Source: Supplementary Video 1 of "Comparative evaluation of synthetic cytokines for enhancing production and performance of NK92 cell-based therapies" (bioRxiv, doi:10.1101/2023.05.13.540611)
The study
The authors engineer NK92, an immortalized human natural killer-like cell line grown in suspension, to express membrane-bound or soluble synthetic cytokines. They compare how each affects cell growth, killing of tumor cells and signaling to neighboring cells.

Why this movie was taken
It is the control of a set of three growth movies. These NK92 were transduced with the empty backbone of the vector used for membrane-bound cytokines (mbSC backbone), so they express no synthetic cytokine; the companion movies show cells expressing membrane-bound IL2 or IL15. This control line is routinely kept in recombinant IL2, but is filmed here in cytokine-free medium. No tumor cells are listed. Single greyscale transmitted-light view by time lapse microscopy; no fluorescent marker is visible. The printed clock runs from 00h00m to 89h37m. Frame interval, objective and scale are not stated for this movie. Brightness and framing differ between the first and last frames; the reason is not stated.

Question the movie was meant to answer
How do the number, grouping and appearance of control NK92 change over time without added cytokine?

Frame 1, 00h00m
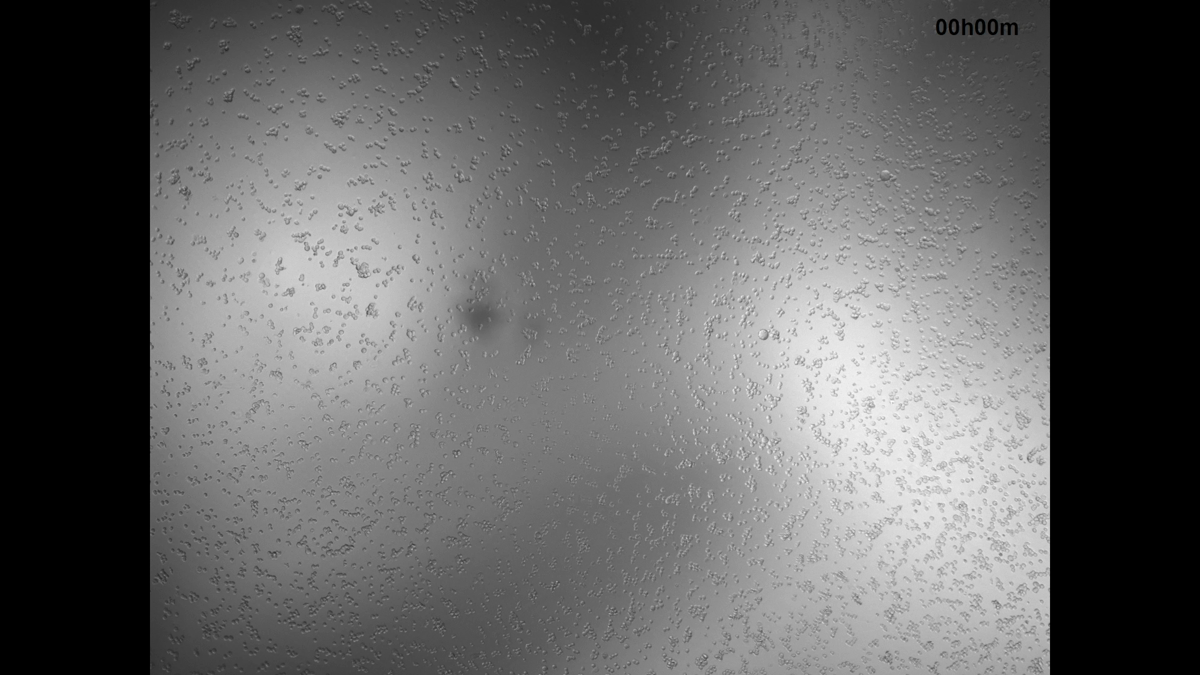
NK92 cells are natural killer-like lymphoma cells that grow in suspension and depend on IL2 from outside. From other work, IL2 binds a receptor built on the IL2Rβ and common γ chains. JAK1 and JAK3 then activate STAT5, alongside PI3K-AKT and MAPK signalling, which sustains survival proteins such as MCL1 and BCL2 and drives growth and division. Growing NK92 typically clump, probably through adhesion pairs such as LFA-1 and ICAM-1. These control cells carry only the empty vector, so they have no membrane-bound cytokine to replace the IL2 now missing from the medium. The movie tests how long they can survive, divide and cluster on whatever signalling remains from their earlier IL2 culture.

At the start the population is dispersed and looks largely intact. Most cells are rounded, with the smooth relief expected of whole cells in unlabelled transmitted light, and they have settled as singles, pairs, short chains and small loose groups. No large, compact aggregates have formed. The small groups may be contacts that survived seeding or cells that settled together; one frame cannot separate these. A few much larger round bodies could be swollen cells or bubbles. Shape alone cannot show viability, and any early loss of STAT5 signalling would be invisible here.

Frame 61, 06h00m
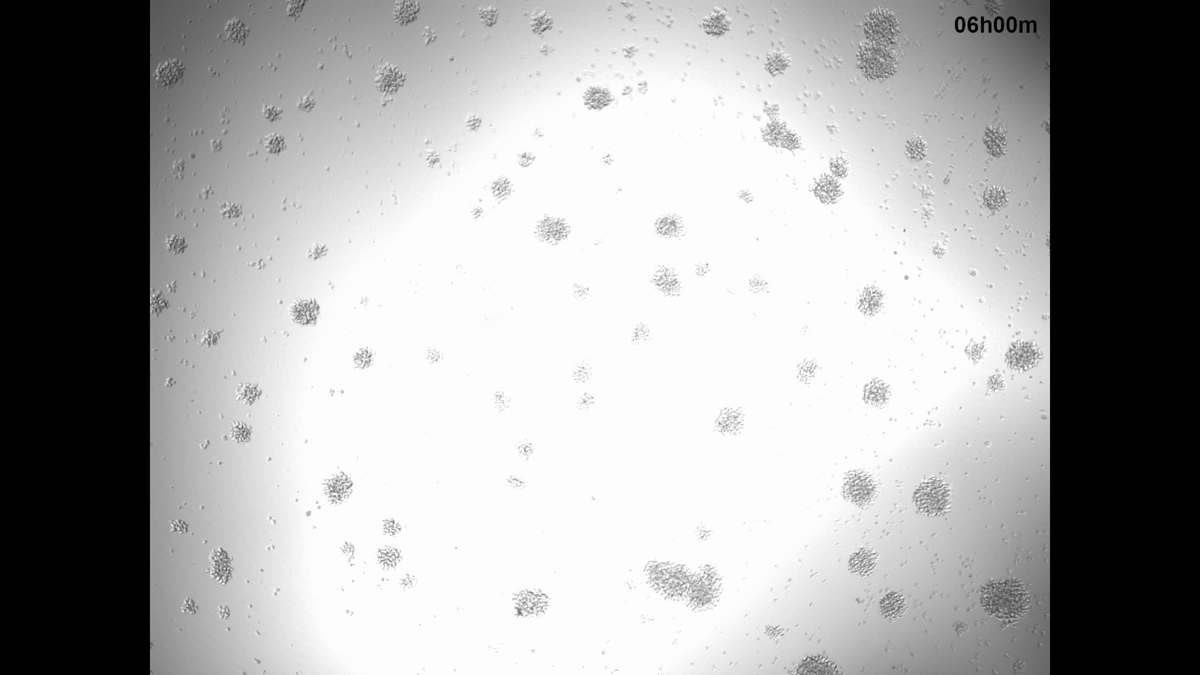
The control NK92 have gathered into clusters without added cytokine. The dispersed singles and short chains of the start have largely given way to dozens of rounded, many-celled aggregates, with sparse single cells between them. Six hours is too short for division to build these from single cells, as NK92 typically take a day or more to double, so existing cells must have come together. They probably crawled by actin-driven motility and stuck on contact, perhaps through LFA-1 and ICAM-1, although settling or fluid movement could also bring them together. Paired and elongated aggregates suggest that neighbouring clusters merge, but the gathering itself was not captured.

Clustering therefore does not yet indicate growth. It suggests that many cells still have working adhesion and energy supply, probably sustained by their earlier IL2 culture. Total cell number cannot be compared, because framing changed and overexposure hides single cells centrally.

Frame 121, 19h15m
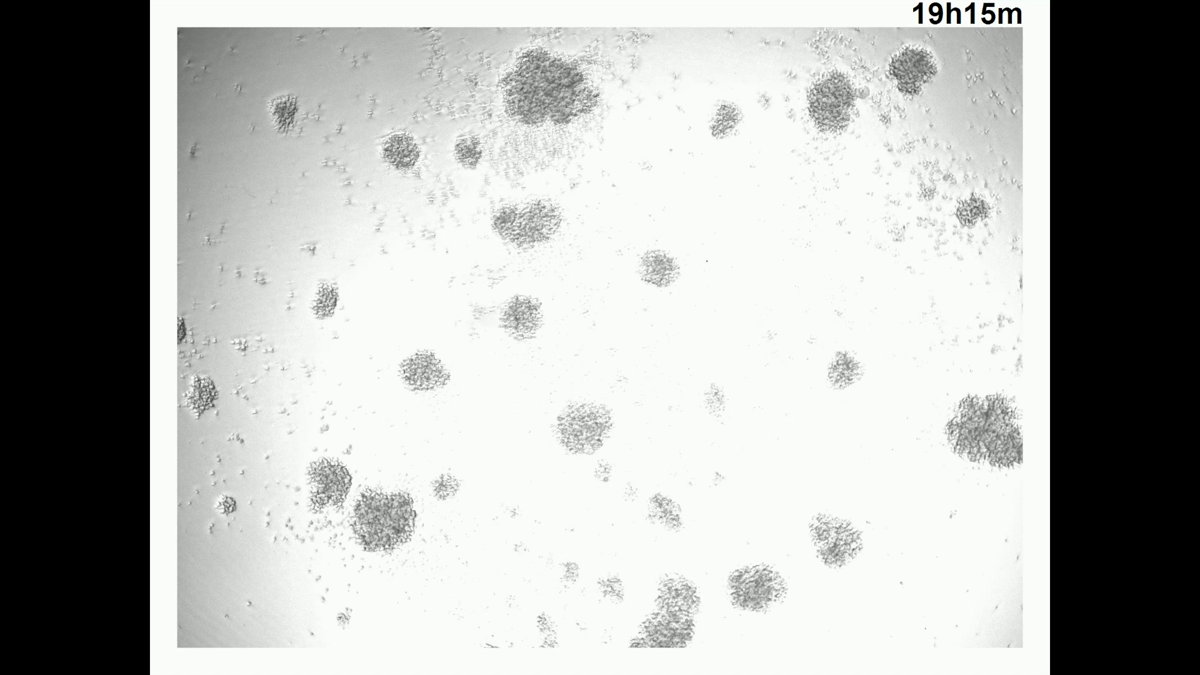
The control NK92 are consolidating into fewer, larger aggregates. The many small clusters seen at 6 hours have given way to roughly half as many, including several big ones with lobed or paired outlines. That shape fits neighbouring clusters fusing, which supports the merging suggested earlier, though no single fusion can be followed because the field has shifted. Adhesion probably holds fused clusters together while cells rearrange by crawling. Thirteen hours could allow some cells to divide, but fewer clusters with larger size needs no growth to explain it.

Loose cells now form a broad carpet around the largest aggregate, with another patch near a small cluster at the field edge. They could be arriving, leaving or simply resting on the well floor; one frame cannot give the direction. Aggregates remain textured and cohesive, without obvious widespread breakdown. Adhesion therefore persists 19 hours into filming without added IL2, although STAT5-dependent survival signalling may already be fading unseen.

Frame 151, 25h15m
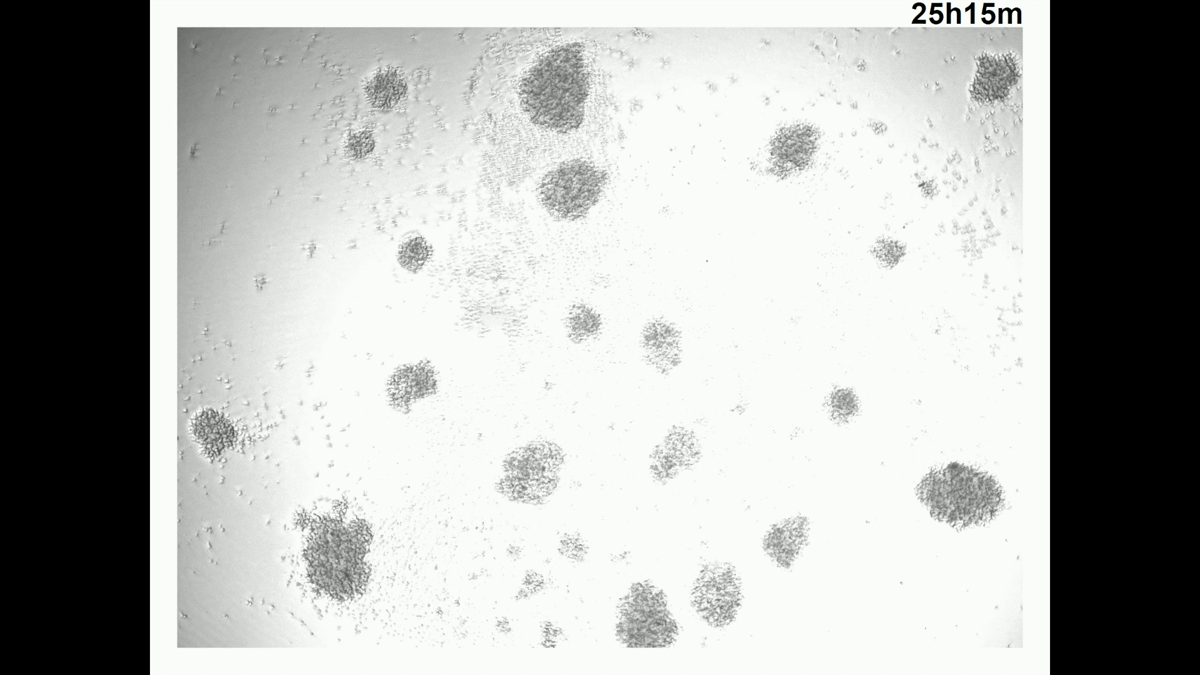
The control NK92 are still consolidating, more slowly than before. The neighbouring pair of aggregates at lower left has been replaced by one large, lobed mass with a ragged fringe, so fusion is the likeliest reading, although the contact itself was not caught. A nearby notched aggregate may also be a recent merger. Some small groups on the well floor appear to have kept their place while the aggregates changed position, so whole aggregates probably moved, either by their cells crawling collectively or by currents in the medium.

The largest upper aggregate now has a smoother outline, consistent with adhesion and cortical tension drawing cells together. Below it, the carpet of loose cells reaches farther, and scattered cells now lie beside the fused mass. They could be shed, left behind by moving aggregates or still arriving. Neither growth nor death is clear: prior IL2 signalling, or survival proteins outlasting it, probably still supports these cells.

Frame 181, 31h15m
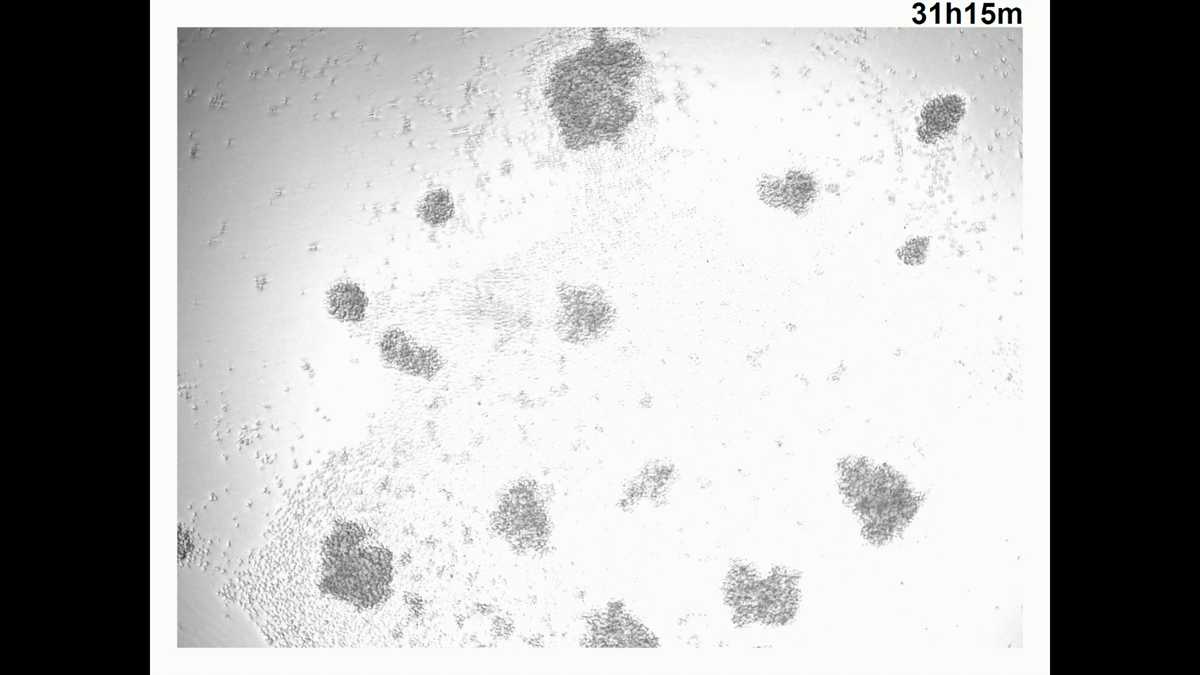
The control NK92 are still fusing aggregates, while many more loose cells now lie outside them. In three places, two neighbouring aggregates have been replaced by one lobed or notched mass: at the top, at right and near the lower edge. The remaining notches suggest recent joins that cells have not yet rounded off by rearranging. Since contact itself was not captured, fusion is inferred, but it explains fewer, larger aggregates without division.

A dense, sharp-edged sheet of single cells now surrounds the lower-left aggregate, and a looser band runs toward the centre, while the earlier carpet below the top aggregate has thinned. Small groups at the left have kept their place, so the field is steady and these cells have redistributed. Currents probably swept them together, as crawling alone would rarely make so sharp a border. Some may have been shed as adhesion weakens without IL2, but arrival from outside the field or division could also add them. Their outlines do not establish death.

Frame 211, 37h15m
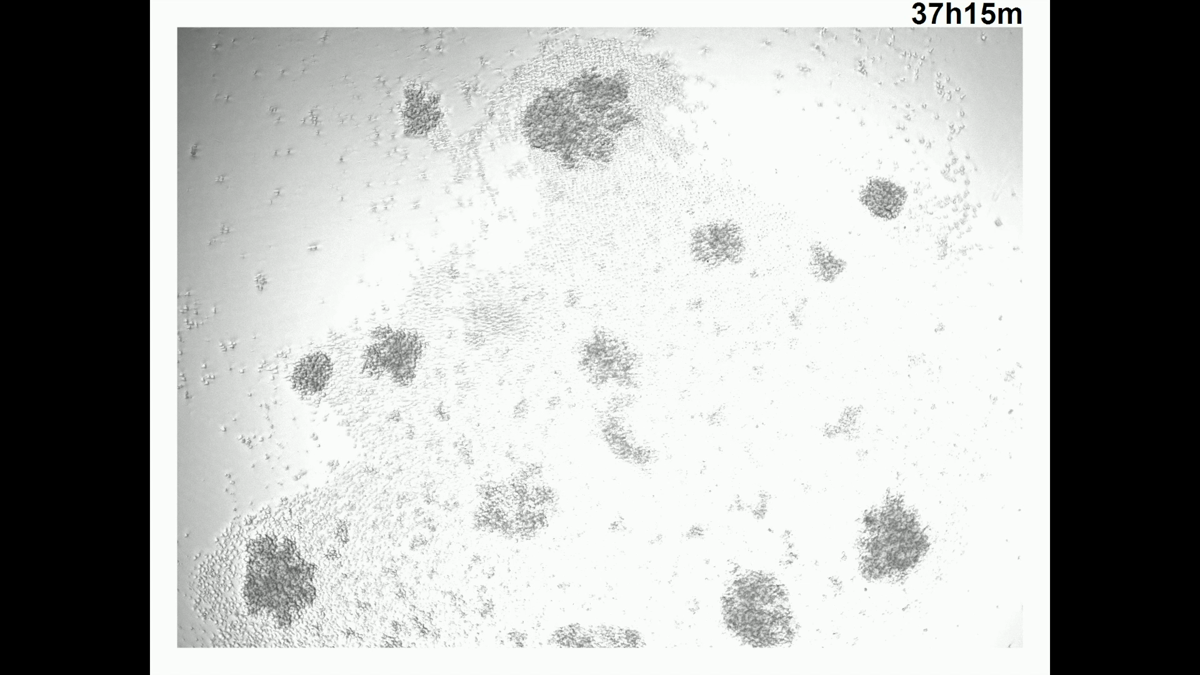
The control NK92 have largely stopped consolidating: about as many aggregates remain as six hours ago, and several have only changed shape. The notched mass near the lower edge and the lobed one at right have become rounder, and the elongated one at left more compact. This supports recent fusion followed by rearrangement, so adhesion and motility still work in these groups.

Loose cells now form a nearly continuous sheet from the top aggregate to the lower-left one, dense around both. One aggregate between them has become looser and patchy at its centre, so it may be flattening or releasing cells, although overexposure there exaggerates gaps. Weakening adhesion as IL2 signals fade could explain this, but so could currents, since aggregates shifted in different directions while small groups at left stayed put. Arrival from outside the field or some division could also supply loose cells. Neither net growth nor widespread death is evident.

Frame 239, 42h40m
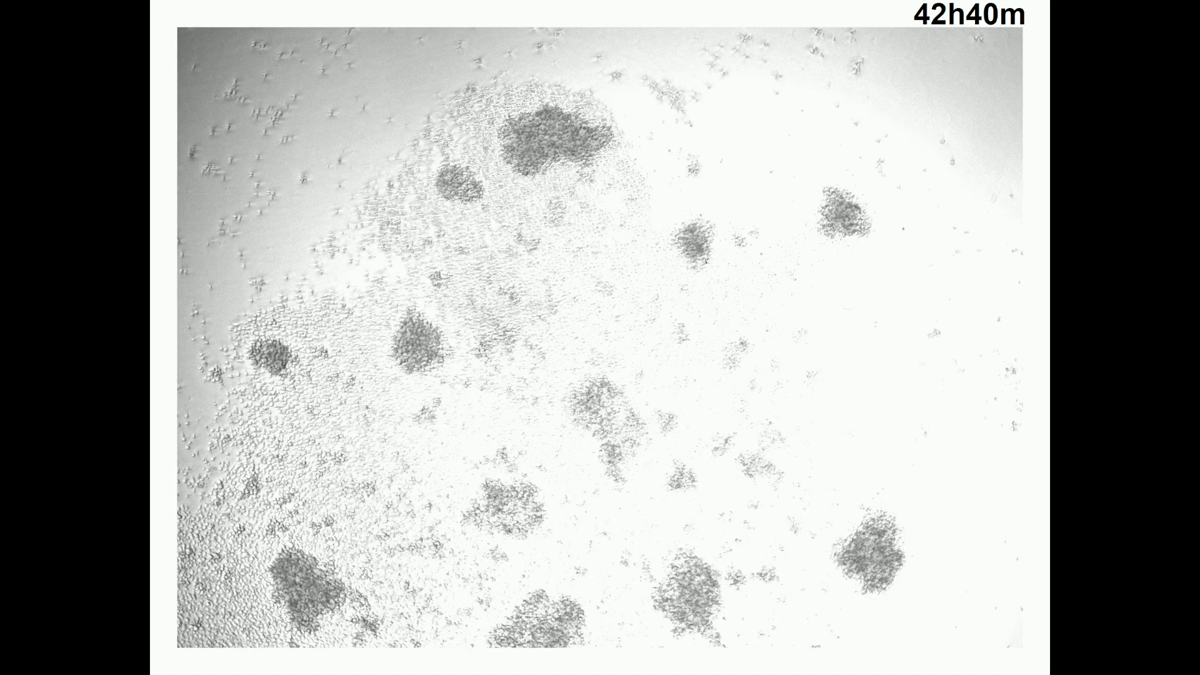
The control NK92 aggregates are now losing cells faster than they gain them, although some still join. The top aggregate, fully in view, covers about a quarter less area than at 37h15m, while loose cells have spread into a broader sheet around the small aggregate beside it and along the left edge. Shedding into the sheet is the likeliest link, since individual aggregates shrink as loose cells spread beside them. Tighter packing could contribute, and death of cells at the aggregate surface would not be recognisable here.

Adhesion has not failed everywhere. At the centre, a round aggregate and the elongated one below it now form one loose, tailed mass, and at upper right a small aggregate has probably joined its larger neighbour. The number of sizeable aggregates is unchanged, so these contacts are offset elsewhere. Aggregates to the right mostly shifted left, and several on the left shifted right, so currents probably also redistribute cells within and beyond the field. Fading IL2 signals could weaken cohesion, but nothing in this view reports them.

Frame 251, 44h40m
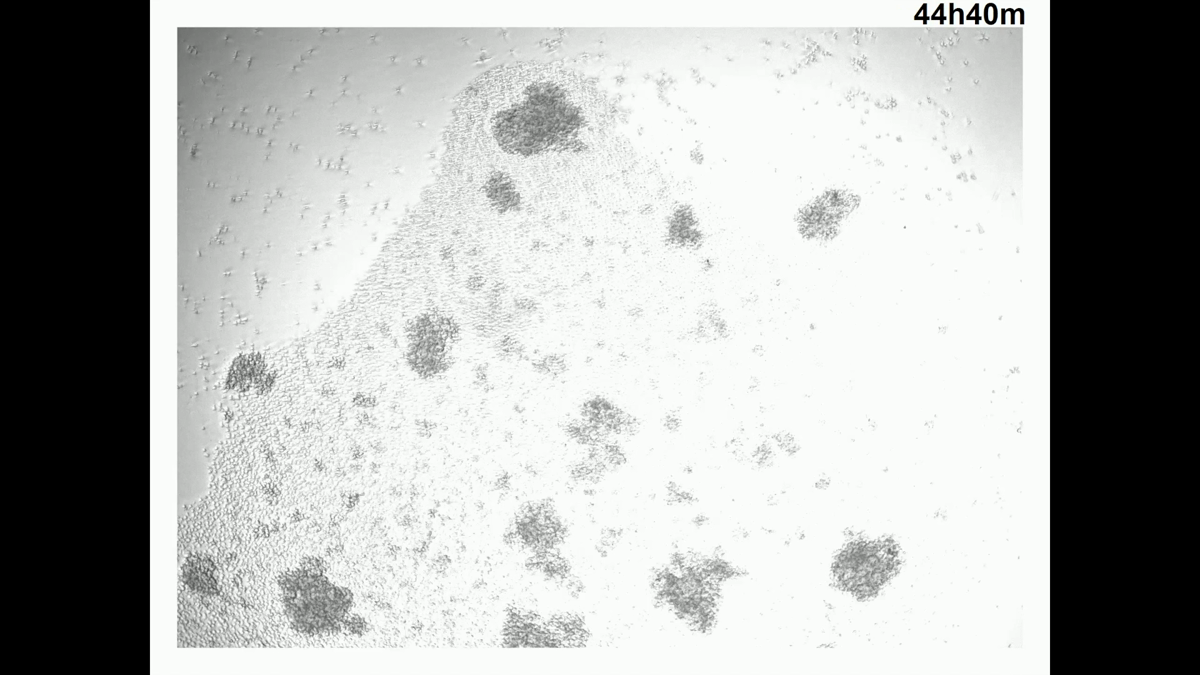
The control NK92 are rearranging rather than simply consolidating, and some of their contacts prove weak. The loose, tailed mass at the centre has broken into patches, so the join I reported at 42h40m was loose or temporary, not a lasting fusion. The patchy aggregate below it sent a trail of cells toward its neighbour at the lower edge, which briefly bridged them before thinning again. Other aggregates lengthened or became notched within half an hour but stayed cohesive, so their cells still hold together while changing position.

The loose cells have drawn into a sheet with a smooth, sharp border, its ragged upper-left margin clearing progressively over about 90 minutes. Currents probably packed them, perhaps helped by cell-cell adhesion, while scattered cells remain outside. An aggregate also entered at the left edge, confirming arrival from beyond the field. Fading IL2 signals could be weakening adhesion, but these changes are too quick and local to show that, or to imply growth or death.

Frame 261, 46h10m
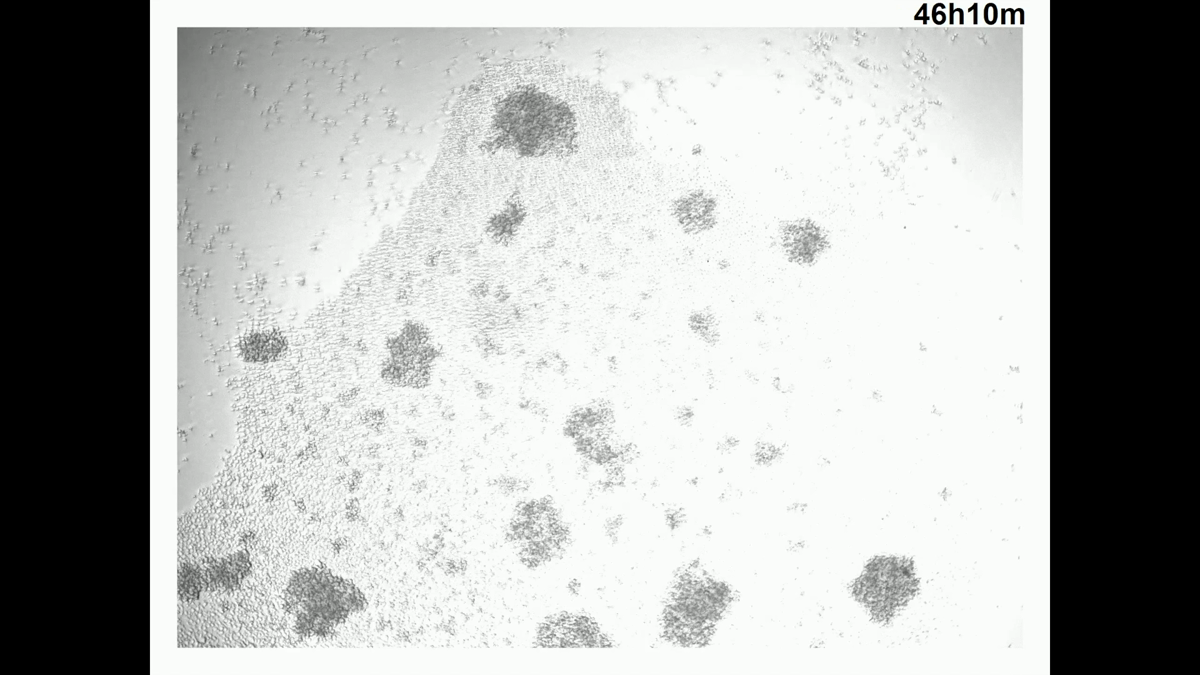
The control NK92 are still able to join and pull aggregates together at 46 hours without IL2. At the lower-left edge a second aggregate entered the field and, within about half an hour, met the one that had arrived earlier, forming one elongated mass. This is the first contact caught between sizeable aggregates, although their cells may not yet have mixed. Nearby, the large aggregate drew a small satellite against its flank and largely absorbed it, as expected if adhesion holds cells while crawling rearranges them.

The patchy aggregate took back its tail and became a rounded group, while the star-shaped one beside it lost its arms. The central patches also regathered into a crescent, so the break-up I described at 44h40m was reversible rather than lasting dispersal. This weakens the case for failing adhesion. The loose-cell sheet persists with local shifts at its border, and no clear growth or widespread death is visible.

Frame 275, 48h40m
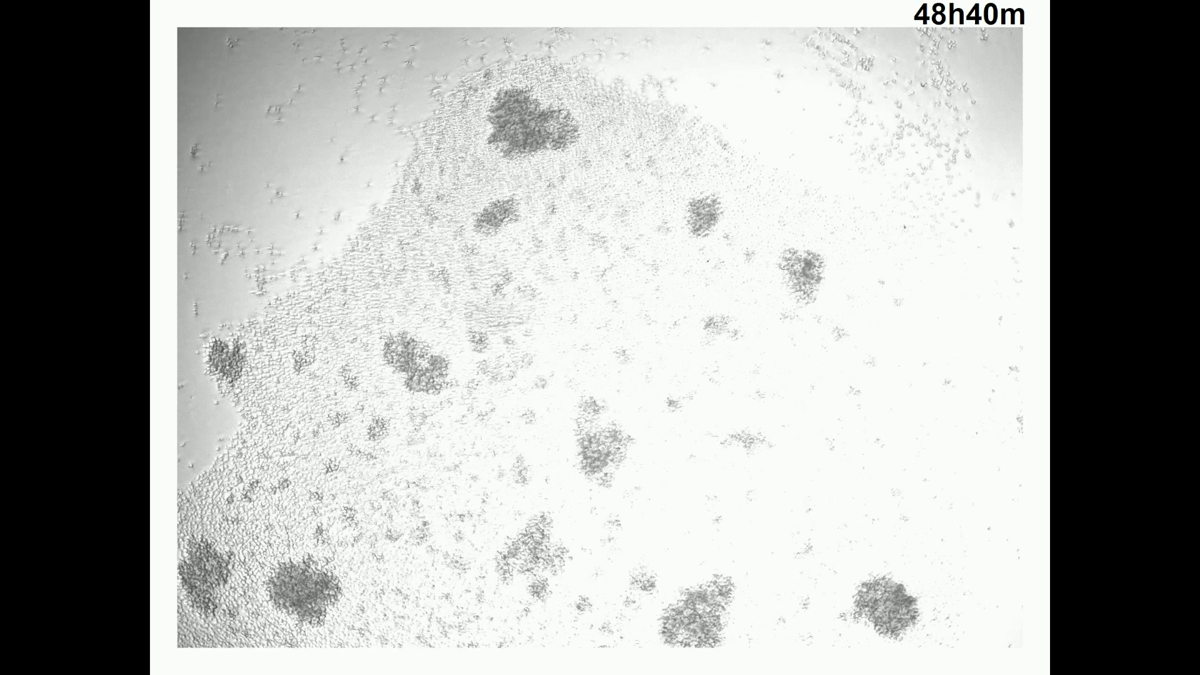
The control NK92 keep reshaping their aggregates, and single aggregates can become lobed on their own. Within the left sheet, a compact group split into two joined lobes over about 90 minutes and kept that form, while the top aggregate pushed out a side lobe. No sizeable partner reached either, so the notched outlines I took earlier as signs of fusion are weaker evidence than I suggested. The cells probably crawl and exchange contacts inside a loosely bound mass, with currents perhaps pulling on it.

At the lower-left edge, the joined pair has become one rounded mass, consistent with lasting adhesion, although it drifted partly out of view meanwhile. The central crescent also gathered into a denser group, while the patchy aggregate below it loosened again, so cohesion varies locally. The sheet spread outward on both sides of the top aggregate, probably by redistribution. An aggregate left through the lower edge, so fewer here does not mean death.

